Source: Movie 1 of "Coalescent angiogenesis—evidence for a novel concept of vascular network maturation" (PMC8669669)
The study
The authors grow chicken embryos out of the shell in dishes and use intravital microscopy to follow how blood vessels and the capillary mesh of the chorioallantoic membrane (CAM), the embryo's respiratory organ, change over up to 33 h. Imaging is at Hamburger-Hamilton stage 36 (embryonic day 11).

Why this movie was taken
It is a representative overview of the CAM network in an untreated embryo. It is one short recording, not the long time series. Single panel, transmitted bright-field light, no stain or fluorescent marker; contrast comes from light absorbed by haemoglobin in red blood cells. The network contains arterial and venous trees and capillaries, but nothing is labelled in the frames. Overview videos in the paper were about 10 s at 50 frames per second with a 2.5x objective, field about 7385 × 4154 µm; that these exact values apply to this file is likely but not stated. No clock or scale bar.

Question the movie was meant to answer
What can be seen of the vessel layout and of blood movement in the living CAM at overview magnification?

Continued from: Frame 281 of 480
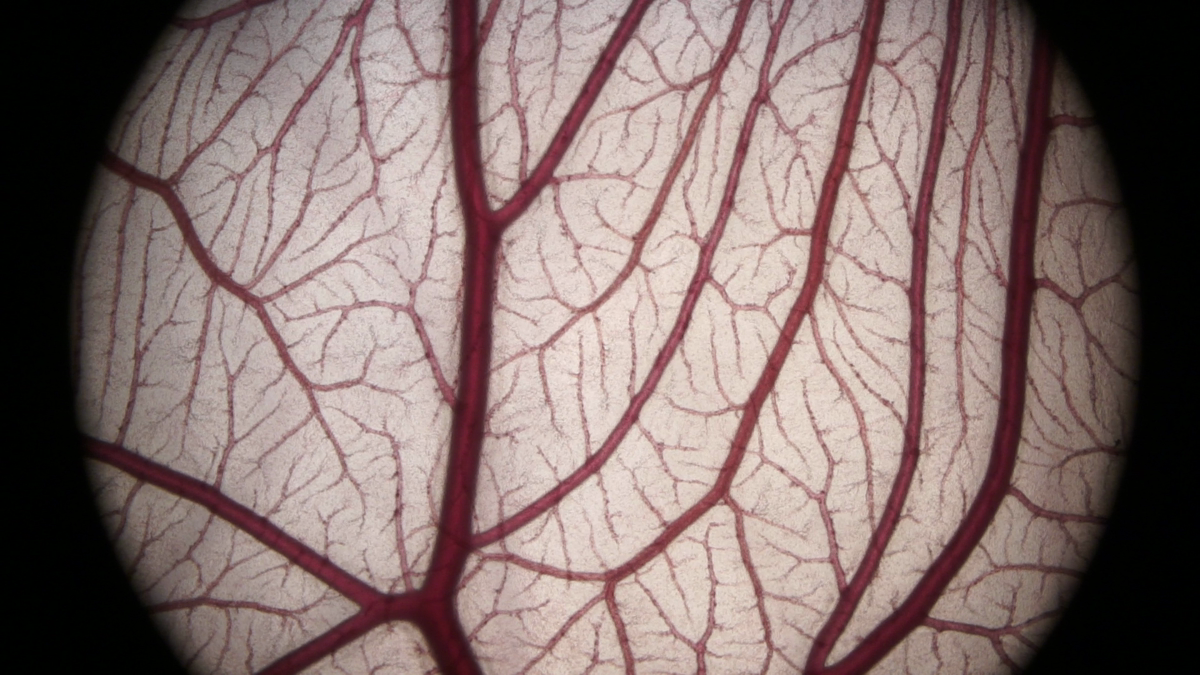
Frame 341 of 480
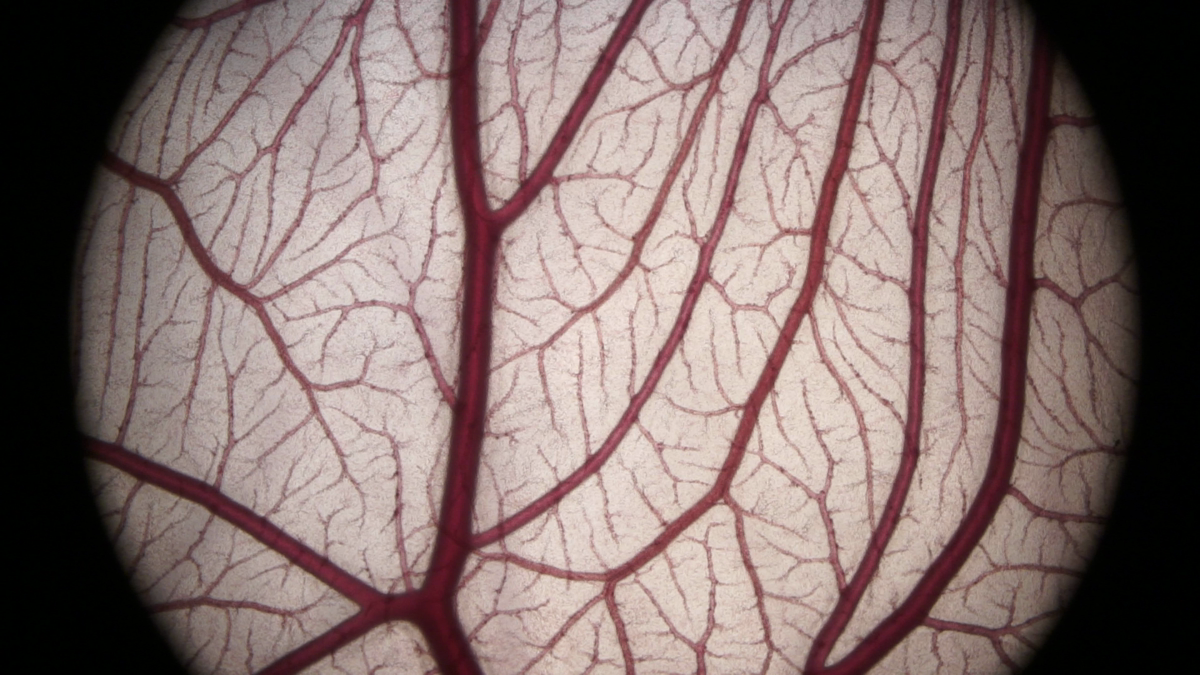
The circulation runs steadily over this interval, about 1.2 s and three beats at the usual rate. The large vein carries blood at about 1.9 mm/s and the thin arterial branch at about 0.6 mm/s, each in its established direction. The membrane is quieter than before: it sways by no more than about 6 µm and ends almost where it began, so the embryo barely tugged on the exchange surface. No segment slowly constricts and relaxes, although arteriolar vasomotion often takes several seconds or longer and could escape so short a recording.

Some beads also lie on the venous side. The slender, brighter vessel between the two darker trunks is a vein, with blood running toward its thick end at about 1.1 mm/s, yet it carries a few fixed dark specks. They are fewer and fainter than on arterial twigs, so rising branches still look mainly arterial. The venous specks may be small tributaries joining, or arterial twigs crossing the vein at another depth.

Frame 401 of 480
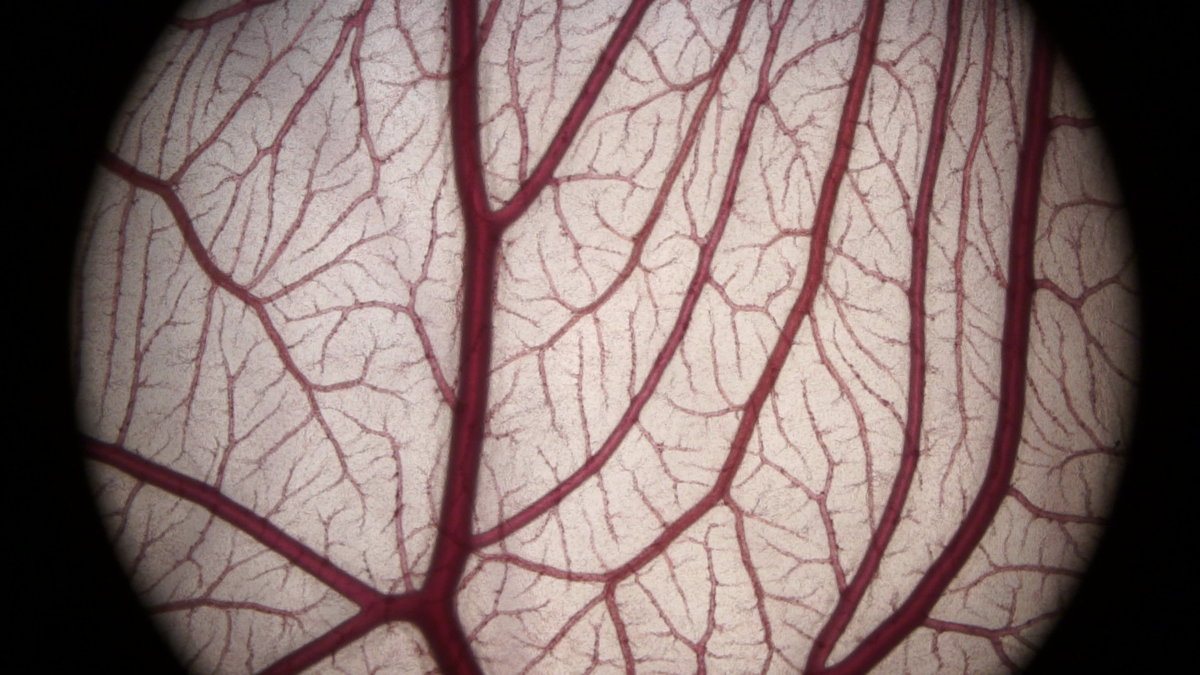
The membrane stays in steady pulsatile flow over this interval, about 1.2 s and three beats at the usual rate. Venous blood runs at about 1.3 mm/s in a small side branch and 2.1 mm/s in a large vessel. The pale exchange territories keep their even mottling: no patch blanches or fills with blood. Any switching of capillary perfusion between regions is therefore absent, too slow or too faint to show here.

The fixed layout shows that the arteries do not subdivide only step by step. The darker trunks also bear very fine twigs directly along their sides, alongside larger branches that divide further. These short twigs probably feed the capillary sheet bordering each trunk, while the longer branches serve tissue farther away, so a large artery need not leave a strip of exchange surface unserved. Flow can be followed in the longer branches, but these shortest twigs are too small for it to be read one by one.

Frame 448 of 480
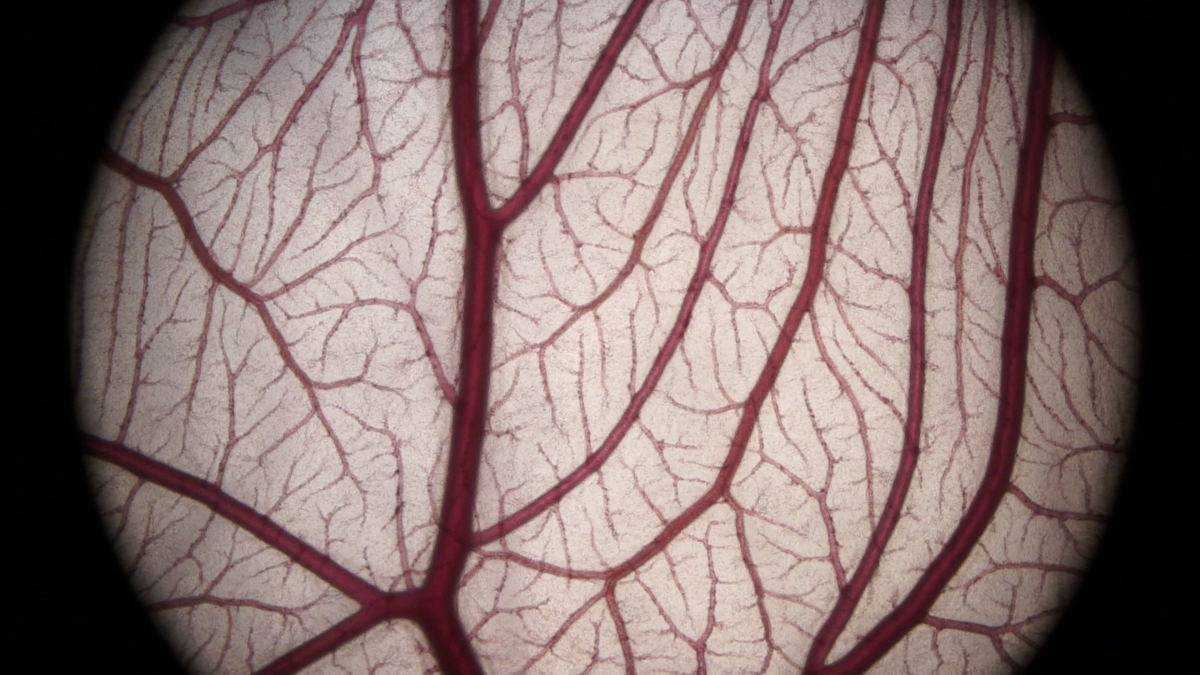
The membrane is jerked suddenly at the end of this interval. For most of its 0.9 s, about two and a half beats at the usual rate, the sheet lies nearly still; then within the last three frames all vessels shift together by about 15 µm. An embryo movement is a likely cause, since skeletal contractions disturb CAM imaging in other work (PMC6303259), but a knock to the dish would look similar. The layout survives the jerk.

Blood flow continues along both trees, and it settles the geometry between two converging darker trunks. A somewhat brighter vessel enters the wedge at its open end and thins toward the trunks' junction, while side branches of the darker trunks reach back to meet its twigs. Blood runs outward along the darker side branches and back along the brighter vessel toward its thick end, at about 1.3 mm/s. The brighter vessel is thus a vein draining the tissue between two arteries, repeating the opposed layout on the other side of the central trunk. Their junction is therefore where a feeding artery divides.

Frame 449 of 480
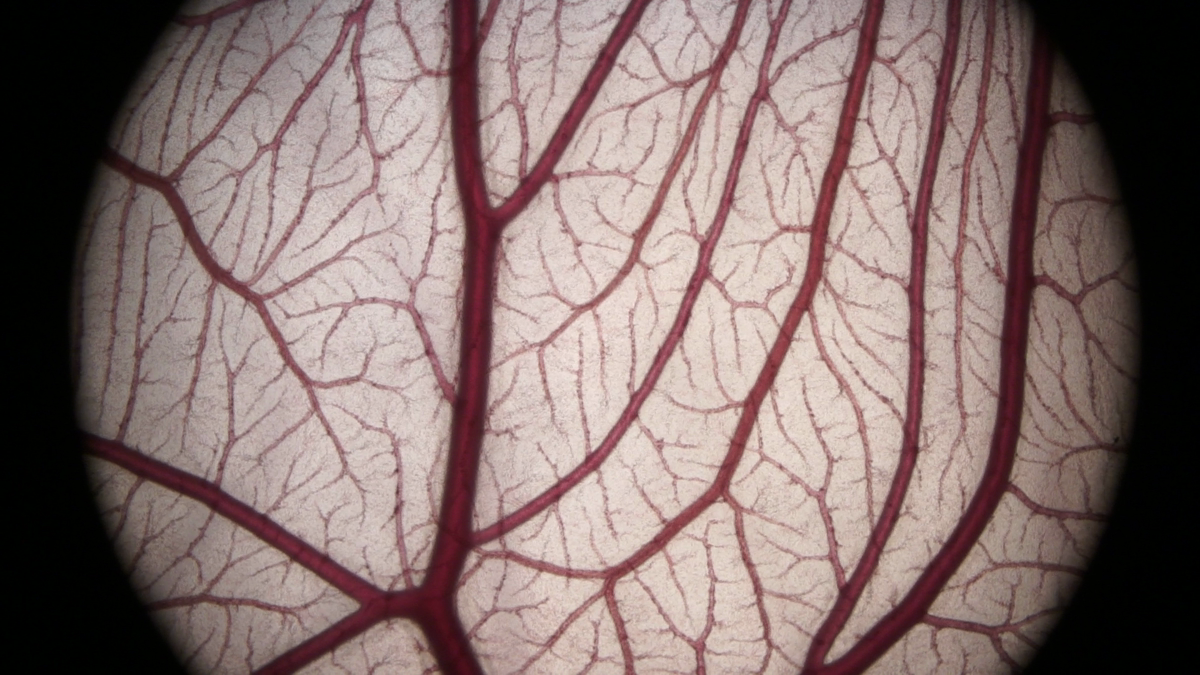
The membrane is still being pulled: all vessels shift together by about 7 µm in this single frame, about 0.02 s at the usual rate. After allowing for that shift, red cells have also advanced in their usual directions, about 2 mm/s along the large vein and 0.8 mm/s along a thin arterial branch, so the jerk does not interrupt the flow.

The layout bears on whether the two trees join where they touch. Fine twigs of the darker tree, which carry blood outward, reach the brighter trunk, and at two places a faint line appears to continue across that trunk rather than end in its wall. This favours arterial twigs and vein crossing at different depths instead of forming a direct shunt. Which lies nearer the air cannot be read, because absorption adds up whichever is on top; in other work, CAM veins lie above and arteries beneath (PMC6303259). A small connection cannot be excluded.

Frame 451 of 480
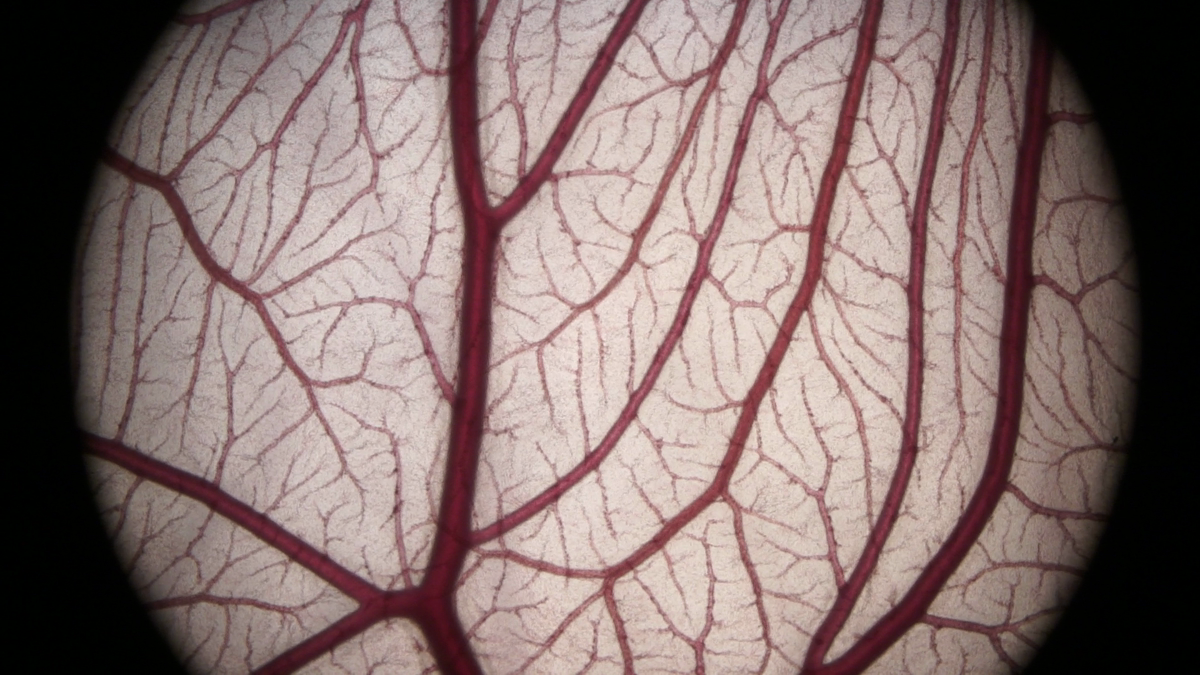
The jerk carries the membrane a further 7 µm over these two frames, about 0.04 s at the usual rate, and brings it close to its greatest displacement. Blood keeps its course, at about 1.6 mm/s in the vein beside the central trunk and 0.5 mm/s in a thin arterial branch.

The layout lets me tighten the estimate of exchange distance. The vein beside the central trunk receives a comb of nearly parallel twigs, and twigs of the neighbouring arterial tree run up between or alongside their tips. With the probable field size, adjacent twigs lie roughly 150–250 µm apart. As one set supplies and the other drains, most red cells would probably cross only one or two hundred micrometres of capillary sheet between them. Such short paths would keep resistance low and let many capillary routes work in parallel, although the routes themselves are not resolved here.

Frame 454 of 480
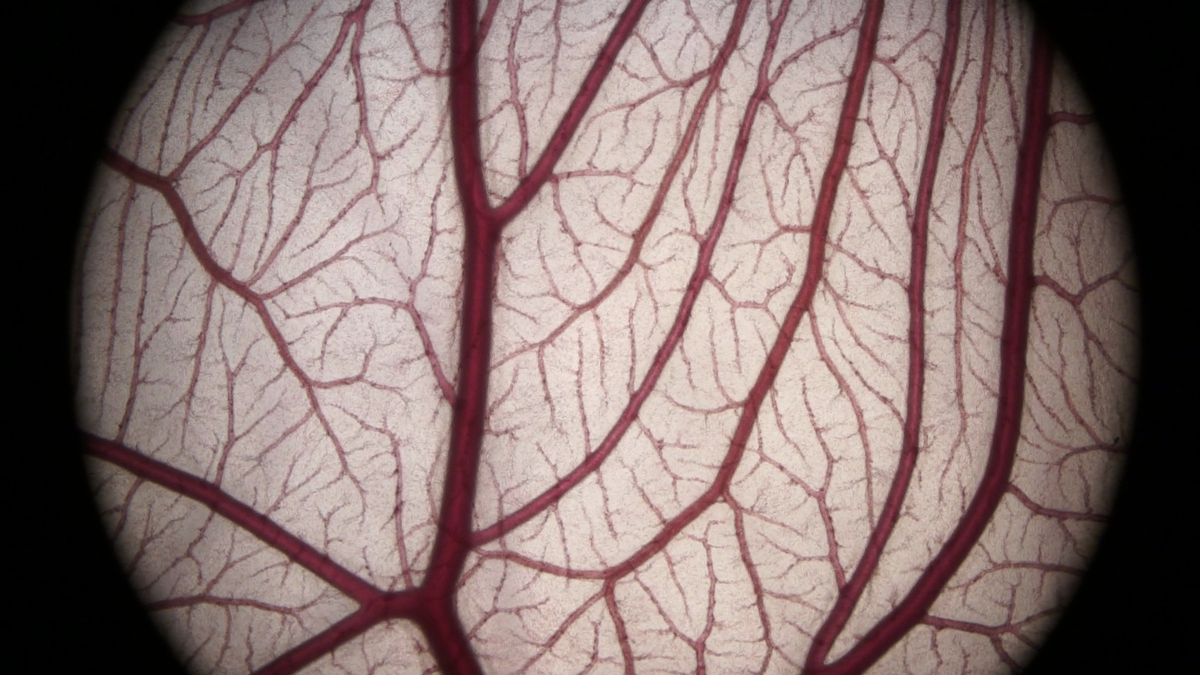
The membrane begins to spring back: over these three frames, about 0.06 s at the usual rate, its vessels reverse direction and return by about 6 µm. This quick recoil fits an elastic sheet released from a brief pull. Blood still runs outward in the arterial branches and back in the veins.

The layout shows how some of the finest vessels end. Beside the darker trunk, and in the tissue between it and its brighter neighbour, short twigs splay into small brush-like tufts that fade into the mottled sheet and keep their shape from frame to frame. This supports my first suggestion that the endings are not blind. Each tuft is probably where a terminal vessel opens into several capillary routes at once. Tufts on the darker, arterial tree would spread blood over a small patch; those on venous twigs would collect it. The capillary connections themselves are not resolved here.

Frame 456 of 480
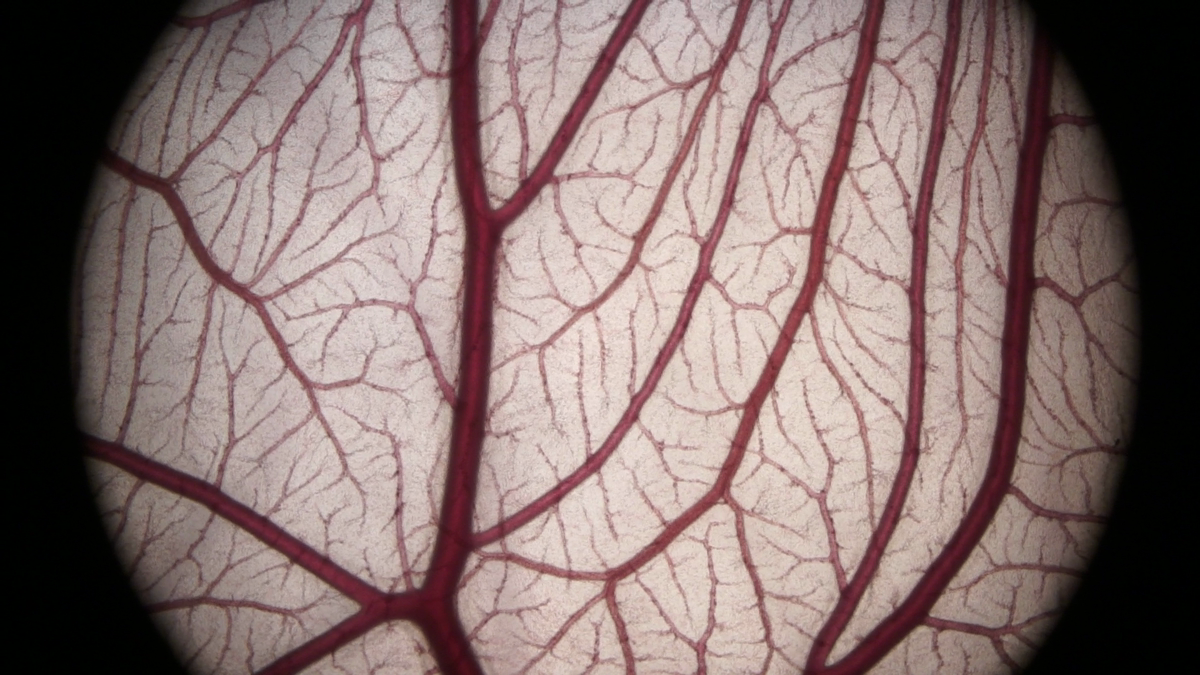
The membrane recoils fastest here, by about 11 µm in two frames, or 0.04 s at the usual rate. Calibres and bead positions survive the recoil, and red cells still move toward the thick end in a venous side branch at about 1 mm/s.

The calibres suggest how the arterial tree is matched to its blood load. The central darker trunk divides into two upper limbs about 180 and 135 µm wide, yet the trunk that feeds both is only about 205 µm wide. In many vascular beds endothelial cells sense wall shear stress and vessels adjust their diameter to it, so that flow scales with about the cube of diameter; by that rule limbs of these widths would need a parent of about 200 µm. The junction fits the rule well, although one junction is no test of it, and apparent widths in transmitted light are approximate. A modest widening can therefore carry the blood of both limbs without raising shear.

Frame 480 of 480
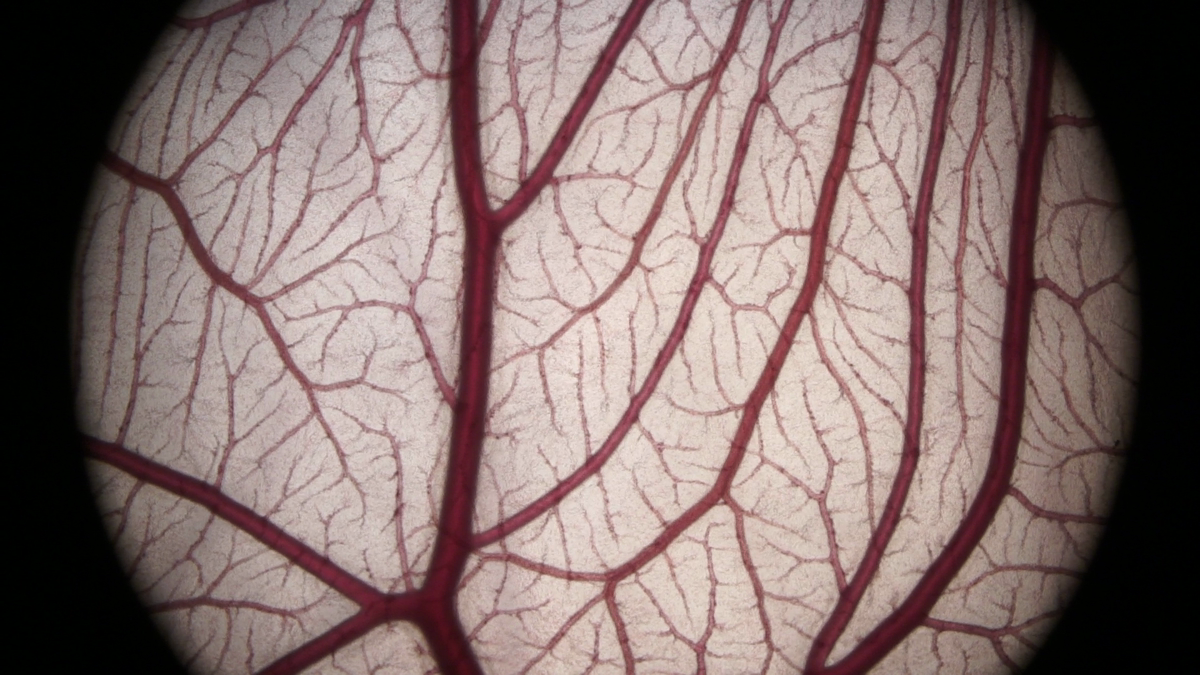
The membrane settles after its jerk, swinging once more by several micrometres before the recording ends. These 24 frames span about half a second at the usual rate, a little over one beat. Blood flow is unchanged by the disturbance: about 2.1 mm/s in the large vein, 1.2 mm/s in an arterial side branch and 0.5 mm/s in a thin arterial twig, each in its established direction. Beads and twig tufts stay fixed.

The largest trunks give up their direction only when the whole recording is pooled. Blood climbs the central darker trunk at roughly 4 mm/s and also runs outward, at about 2.5 mm/s, in the darker trunk that leaves its lower junction to one side. The darker tree is therefore arterial from trunk to twig, and the pulse within it shrinks toward the veins: speed in a thin arterial twig roughly doubles within each beat, whereas in the veins it rises by about half.

The brighter and darker trees keep their separate tints to the end. With direction known, the tints fit the embryo extracting oxygen and the membrane reloading it.

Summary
The chorioallantoic membrane is the embryo's lung. Allantoic arteries bring oxygen-poor blood to a thin capillary sheet, and veins return it loaded with oxygen. The field shows two interleaved trees, and blood movement identifies them. In the darker tree, red cells run from the large central trunk into its branches and twigs, so it is arterial. In the brighter tree, they run from twigs toward the thick ends, so it is venous. The trees taper in opposite directions, so neighbouring arteries and veins flow in parallel.

From frame 1 to frame 480, about 9.6 s at the likely 50 frames per second, flow is continuous and pulsatile. Speed rises and falls about every 19 frames, or 2.6 beats per second at that rate, and the large arteries swell by about 1% with each beat. Mean calibre and layout hold, and nothing leaks or empties. The membrane drifts by 10–15 µm at times, and near frames 446–458 it is jerked by about 25 µm and springs back, without interrupting flow. Growth and remodelling need far longer than this recording.

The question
The movie answers both parts. Vessel layout is clear in every frame, for example 1, 281 and 480: trunks up to about 200 µm wide, successive branches, and fine twigs ending in small tufts, with arterial and venous twigs about 150–250 µm apart. Capillaries are not resolved and appear only as mottling.

Blood movement is faint to the eye but can be followed along vessels through consecutive frames. Approximate speeds are 4 mm/s in the central arterial trunk, 1–2 mm/s in medium arteries, 1–2 mm/s in veins and 0.3–0.6 mm/s in most thin arterial twigs. Within a beat, speed in a thin arterial twig roughly doubles, while venous speed rises by about half. All values assume the usual frame rate and field. The direction in the large trunk at the far side of the field is less certain than in the others, and transit through the capillary sheet is not seen.

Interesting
First, the beat of 156 per minute is slower than the 206–231 per minute reported in eggs at this age (PMC6891743). A cooled dish is a plausible cause; a frame rate above 50 would also explain it. A recording with a clock and dish temperature would decide.

Second, fixed dark beads line the arterial twigs about twice as strongly as the venous ones. They match the vertical 'chimneys' described along CAM arterioles (PMC6303259), which would feed the sheet along the artery's length. I am fairly confident; kinks or perivascular cells are alternatives. A confocal depth series with a plasma tracer would show them.

Third, fine arterial twigs reach a venous trunk, and a faint line seems to continue across it (frame 449). I favour crossing at different depths over a shunt, with moderate confidence, because blood slows to about 0.3–0.4 mm/s in the arterial twigs approaching the vein. Depth-resolved imaging and tracer transit would decide.

Fourth, the sudden jerk near frame 446 could be an embryo movement or a knock. Filming the embryo at the same time would tell.

